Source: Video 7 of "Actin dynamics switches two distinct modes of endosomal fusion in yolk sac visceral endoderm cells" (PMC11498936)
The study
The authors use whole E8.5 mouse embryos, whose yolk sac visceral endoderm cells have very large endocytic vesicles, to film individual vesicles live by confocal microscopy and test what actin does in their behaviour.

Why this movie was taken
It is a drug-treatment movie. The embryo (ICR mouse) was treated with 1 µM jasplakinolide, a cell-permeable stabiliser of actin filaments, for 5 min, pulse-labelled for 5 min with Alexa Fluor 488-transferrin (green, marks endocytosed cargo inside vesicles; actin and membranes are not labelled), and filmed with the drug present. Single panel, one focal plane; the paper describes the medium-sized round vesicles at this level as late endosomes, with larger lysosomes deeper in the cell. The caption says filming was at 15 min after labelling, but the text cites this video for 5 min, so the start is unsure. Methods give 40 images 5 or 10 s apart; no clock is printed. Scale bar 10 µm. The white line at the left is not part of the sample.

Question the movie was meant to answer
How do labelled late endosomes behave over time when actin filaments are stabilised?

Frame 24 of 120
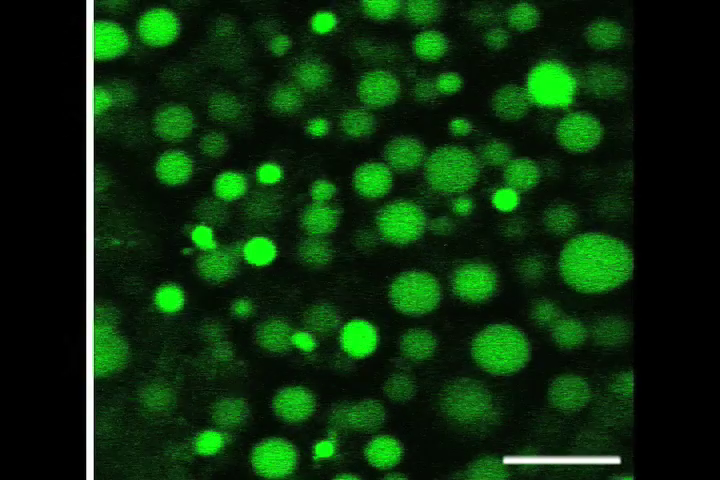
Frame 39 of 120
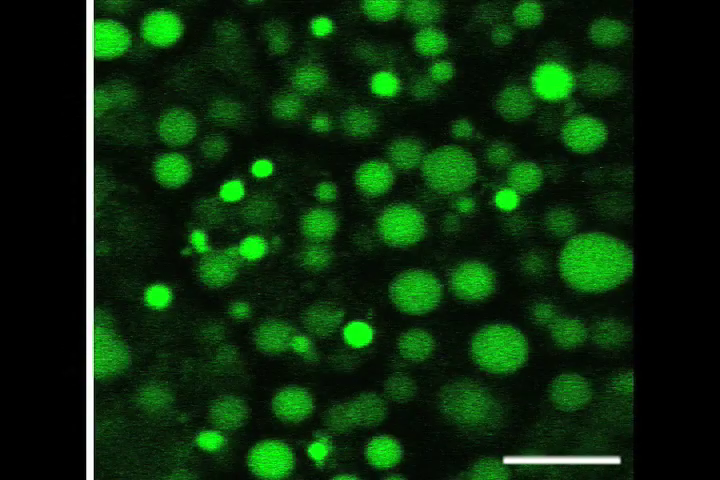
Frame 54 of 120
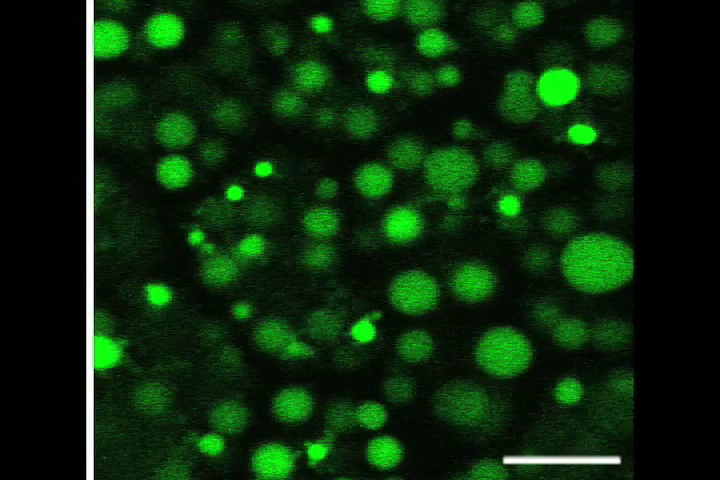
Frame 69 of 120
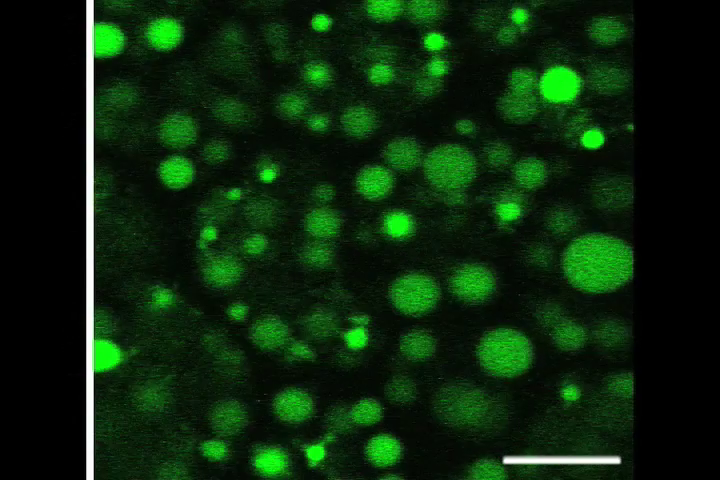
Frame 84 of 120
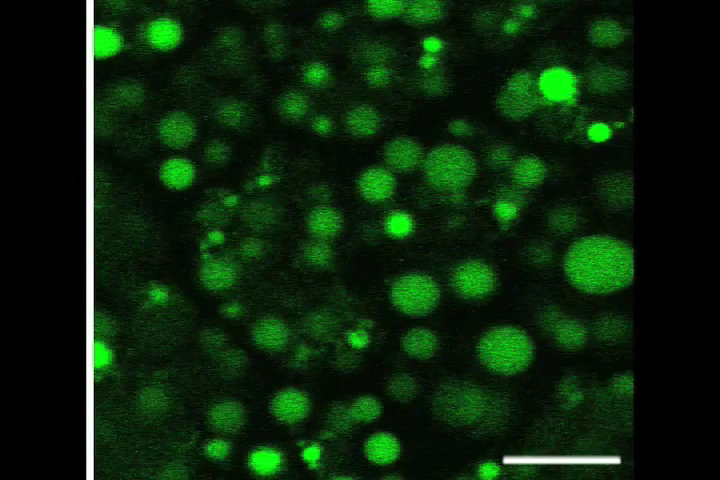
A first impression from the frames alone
Some contracted endosomes hold a small, bright state for most of the movie instead of going on to fade. Frames: not every endosome that concentrates its transferrin goes on to lose it. One small bright endosome with bumps near the lower edge is already condensed at frame 1 and is still a bright spot beyond frame 100. The one that shrank to about 2 µm by frame 54 is still bright at frame 117, about 20 images later. The large one above it stays compact and very bright from about frame 34 to the end. Others (the former touching pair, the one cut by the left field edge) pass from bright to nearly gone within roughly 10-15 images. Inference: concentration and final cargo release may be separable steps, with a pause at a narrow opening or a closed, condensed endosome. If stabilised actin lengthens or populates this pause, it would place actin turnover at the final collapse rather than at the start. Saturated display may hide slow loss.

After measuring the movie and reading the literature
One shrunken endosome nearly stopped emptying
In one movie of mouse yolk-sac cells with stabilised actin, 1 of 12 hand-timed shrinking vesicles lost roughly half of its labelled cargo and then almost stopped losing it for about three minutes; no untreated comparison is large enough to say whether the drug matters.

Two tests that the drug claim needs are missing: bright-state lifetimes in matched untreated embryos, and unsaturated z-stacks. The closest available control, video 2, yields 1 screened contraction among 28 tracked vesicles. The role of stabilised actin therefore cannot be judged.

Late endosomes in these cells pass cargo to lysosomes by slow bridge fusion: they shrink, brighten and disappear. The reader named three that hold a bright state. One is refuted: the small endosome at the lower edge loses about 63% of its estimated cargo under a clipped display. One cannot be measured: the large upper endosome stays near 3.3 um but its core is clipped throughout.

One holds up. The 2 um endosome loses 42-63% of its cargo as it shrinks, then about 0.8% per image for the last 19 images with every fit range, against 0.4-0.7% bleaching in intact vesicles. It is not perfectly flat: its contours shrink 10-26%, most at the highest levels. Among 12 hand-timed contractors it is the only one this close to bleaching; eight lose 4.5-11% per image and three lie between. 

A blind count weakens the contrast. Nine bright contractors found automatically lose 2.2-10.7% per image when counted from first shrinkage; the 2 um endosome ties with another at 2.2, and 2 of 9 are still bright at the end. Bright time in those that fade is 10-25 images, so bright time alone does not mark it out. This looks like a broad range of rates rather than two classes.

The best reading is variable bridge emptying with a rare near-stop. Lysosome, pore and actin are all unseen here. Against a drug-made pause: most bright contractors in this treated film dim (7 of 9), an untreated vesicle dims as slowly as 2.0% per image, and the paper finds no loss of heterotypic frequency under jasplakinolide and no significant effect of the cofilin-inhibiting peptide.

Fig 8A apparently shows this movie with the bright survivors unremarked. Fig 3F already shows untreated fusion times to about 380 s, and Fig 7 treats homotypic fusion only. Fusion time is scored to disappearance, so unfinished events would have no value. The nearest opened paper, PMC8186482, already proposes that small pores that fail to expand could allow partial exchange and re-sealing. What is new is one live trace consistent with that, in intact tissue.

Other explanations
1. Jasplakinolide creates or lengthens a pause before final collapse: about 7%. The tests needed (matched bright-state lifetimes in untreated embryos; dose series) cannot be run: video 2 gives 1 screened event. For: 1 uM jasplakinolide reduces coat contraction on fused lamellar bodies (PMC4359923). Against: 7 of 9 screened bright contractors in this drug-treated film dim below the bright level; untreated video 2 has a slow bright vesicle (2.0%/image); in the paper, jasplakinolide does not lower heterotypic frequency and the cofilin-inhibiting peptide has no significant effect on it.
2. Display clipping hides steady loss: shown for C, not excluded for A, and contributes little to B, whose unclipped contours also shrink only 10-15%. About 18% as the account of the remaining cases.
3. Concentration without fusion (water or membrane removal, closed vesicle): about 12%, chiefly A, which brightens as it shrinks; B's estimated 42-63% loss argues against it, though that estimate is from one plane.
4. Focus or axial movement: about 3%; large reference vesicles in the same field keep their size, but an individual vesicle moving in z is not excluded.

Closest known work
PMC8186482 (opened passages): nearest. In knockout HeLa cells, EM shows late endocytic organelles joined by small pores, and the authors propose that pores that fail to expand can re-seal, giving kiss-and-run with some content exchanged. Left as new: a live single-vesicle trace with a fast then near-flat phase (1 vesicle) in embryo tissue; the pore is not seen here. PMC11498936 (source, opened): slow bridge fusion; no stopped events reported. PMC4359923 (opened passages): jasplakinolide reduces coat contraction after exocytic fusion; a different organelle and target. PMC5026700 (abstract only): delivery by kissing or complete fusion. PMC3237607 (abstract only): fast then slow cargo loss in PC12 exocytosis.

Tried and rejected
Fixed-blur clipped disk fits: degenerate under saturation. Red/blue channels as unsaturated readout: mostly near-zero in clipped pixels, not used. Summed clipped intensity: underestimates loss. Local brightness beside A and B as sign of a receiving lysosome: uninformative, B enters the box. Saturated-object counts in videos 5 and 6: dominated by large uncontracted vesicles or display gain. My first draft said B's contours were constant; I had not measured them, and they shrink slowly. A 40% loss was also too exact; it is 42-63% by fit range. Automatic screen limits: it starts only from vesicles found in image 1, misses some (E, F, G), stops at jumps, and one rate (left-edge vesicle, 37.7%) and several end-of-film events are unreliable.

